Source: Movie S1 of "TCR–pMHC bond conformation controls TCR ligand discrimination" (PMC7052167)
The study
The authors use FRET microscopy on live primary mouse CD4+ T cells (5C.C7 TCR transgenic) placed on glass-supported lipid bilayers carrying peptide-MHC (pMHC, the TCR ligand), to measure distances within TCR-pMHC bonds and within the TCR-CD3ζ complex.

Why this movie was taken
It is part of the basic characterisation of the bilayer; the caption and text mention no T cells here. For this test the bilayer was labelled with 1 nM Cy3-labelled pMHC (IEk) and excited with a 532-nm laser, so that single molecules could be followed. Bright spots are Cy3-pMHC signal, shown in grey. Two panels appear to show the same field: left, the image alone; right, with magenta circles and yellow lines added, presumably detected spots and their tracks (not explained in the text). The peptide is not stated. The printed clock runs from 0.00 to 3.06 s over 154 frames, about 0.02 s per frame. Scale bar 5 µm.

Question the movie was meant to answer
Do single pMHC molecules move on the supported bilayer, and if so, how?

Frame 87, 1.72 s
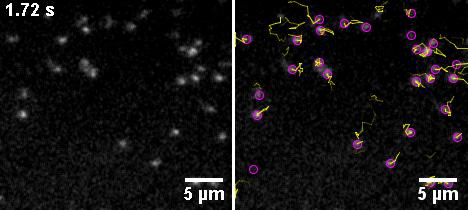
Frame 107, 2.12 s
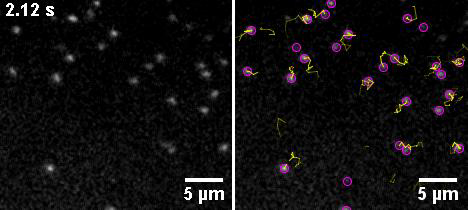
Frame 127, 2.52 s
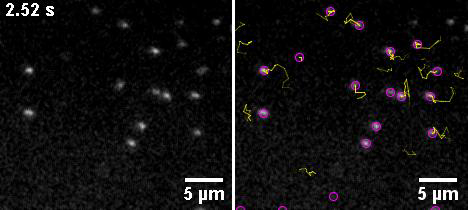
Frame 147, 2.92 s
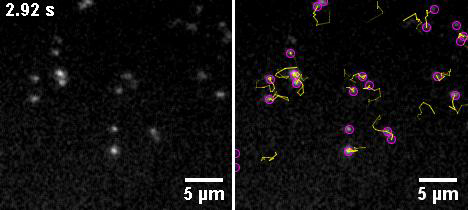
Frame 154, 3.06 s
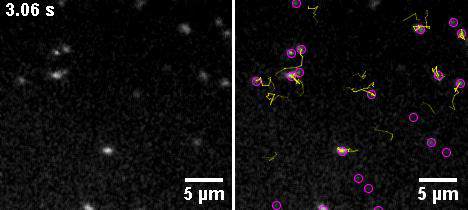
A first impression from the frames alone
Several pMHC molecules appear almost together in a sparse patch, too fast to have diffused there. Frames: at 2.62 s this patch has three detections, one of them broad. At 2.70 s it has about seven, and most persist and move to 2.92 s, so they are not one-frame noise. One of the new spots is the long-lived fixed spot. Rough estimate: about 20 detections in roughly 800 µm² predict about half a molecule in a 5 µm circle, perhaps one in this denser upper half. At 4-5 µm²/s a molecule moves only about 1.2 µm in 0.08 s. One or two new spots lie more than 3 µm from any earlier detection and farther from the field edge, so drifting in does not easily explain them. Inference: a small vesicle or multi-pMHC particle may have landed and released its molecules, leaving a stuck remnant. Recovery of several dark Cy3, one entry at the left edge, an unresolved overlap at 2.62 s, or chance after searching the whole movie are also possible. The notes called this a chance gathering and did not test the speed of its appearance.

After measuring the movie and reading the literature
Chance cluster of newly visible bilayer molecules
In one patch of an artificial membrane, three or four fluorescent molecules really do become visible within about 0.1 s, and at least one cannot have diffused there, but simulations with molecules appearing independently at this movie's own rate usually give an equal cluster somewhere.

The movie follows single Cy3-labelled pMHC molecules on a glass-supported bilayer. The first reader saw a patch on the left fill with spots between 2.62 and 2.70 s and suggested a vesicle or particle had landed. What could not be tested comes first: the supplementary figure for this movie is unavailable, no other movie opened shows single molecules, and the cause of each appearance is not identified.

The filling is real. The patch holds three molecules at frame 131 and six at 135; at 136 another enters near the left edge and an immobile spot lights up at (56,52). Patch fluorescence rises from 11k to 34k while the rest of the field is flat; one molecule is worth about 4k. The reader was partly right that diffusion falls short: with the measured 4.6 µm²/s, one of four new spots, E, lies 2.86 µm from anything seen 20 ms earlier, probability 2e-10; two others are improbable steps, and the fourth is compatible with a dim neighbour.

The landing explanation is not supported. The spots appear at frames 132, 134, 135 and 136, up to about 6 µm apart. Their best recent common origin is dark, and their displacements are larger than in 99% of simulated point bursts. Known fusion to a supported bilayer gives a burst at the particle with an expanding cloud; none is seen. The supposed remnant is as bright as one molecule.

Coincidence suffices. Simulated independent molecules, rendered and run through the same detection and tracking at the measured rate of isolated births, give an equal birth cluster in 57-97% of 37 runs and an equal count rise in 95%; permuting birth times gives three births in 40-83%. Against this, a hand count of four births is rarer: 14% of matched simulations and 0.7-25% of permutations. The event is at the upper end of ordinary. The movie itself has equal count rises at frames 113 and 124, and larger intensity rises in its denser early part.

Why molecules appear is open. Cyanine dark states and blinking as a tracking problem are known, but births show no excess near recent disappearances, although the same test finds simulated blinking. Longer dark states or rebinding of His-tagged pMHC remain possible.

The text and Figs 1 and 2 of the paper do not report the event. Verdict: true observation, n=1, most likely a chance gathering; low interest.

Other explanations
1. Vesicle or multi-pMHC particle landing, with a stuck remnant: about 4%. For: new fluorescence and an immobile spot. Against: the best recent common origin, (40,73) at frame 129, is dark (84-387 units in frames 127-131, against about 4,000 per molecule), and the four displacements have probabilities 0.47, 0.15, 0.014, 0.010, a joint log of about -11, below the lowest 1% (-10) of simulated true bursts. No multi-molecule spot precedes the spread; F has single-molecule brightness. Bilayer washed, vesicles centrifuged. Against my rejection: a visible spot 9 or more frames earlier (e.g. frame 119) is a compatible origin by distance (joint log -5.5), but the molecules would have had to be dark for 0.25 s or more. A quenched or out-of-focus carrier is not excluded.
2. Overlaps coming apart only: about 3%. A (5.2-6.2k) could be two dyes, but the patch sum triples and E lies 2.86 µm from anything.
3. Drift from edge or surroundings only: about 3%. Explains 1 spot, (3,88). Summed rise reached in 17% of 117 runs without births and +5 count in 75% of 48, but not E.
4. Illumination, focus or display step: about 2%. Outside the patch, frames 131-136 give 92k, 85k, 83k, 83k, 90k, 89k. No splice.

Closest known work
Nearest, opened in passages: PMC4021860 (TrackArt, the tracking program of the source paper). It lists immobile probes, aggregates, spurious recognition, high density and blinking as sources of error in bilayer tracking. Same: kind of data and of sudden spots. Differs: does not analyse a local cluster of appearances.
PMC3150058 (single-virus fusion to a supported bilayer; passages opened): hemifusion is a fluorescence burst at a docked particle with an outward expanding cloud. Differs: here there is no bright centre and no cloud, which speaks against fusion.
PMC9916991 (Cy5 dark states; passages opened): reversible cyanine blinking. Differs: Cy5, no bilayer.
PMC4704007 (dye tracking in supported bilayers; passages opened): mobile and immobile spots, motion blur limit about 5 µm²/s at 30 ms. Differs: no burst.
PMC8631473 (fusion pores; abstract start only).
Six searches; none found this event. What is left as new: only that one chance cluster occurs in this movie, which is not a finding.

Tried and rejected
Splitting overlap: patch sum triples. Global brightness step: field outside flat. Point burst: best recent origin dark and displacements too large. Visible origin at any frame from 118: compatible only with frames 118-123, i.e. with a long dark interval. Short-gap blinking as the source of births: no excess in data, clear excess in a simulated positive control. Diffusion without births: same summed rise in 17% and +5 count in 75%, but too few isolated births (6.3 against 32) and cannot place E. First simulation batch (12 runs per setting) superseded by checks. Supplement not available.

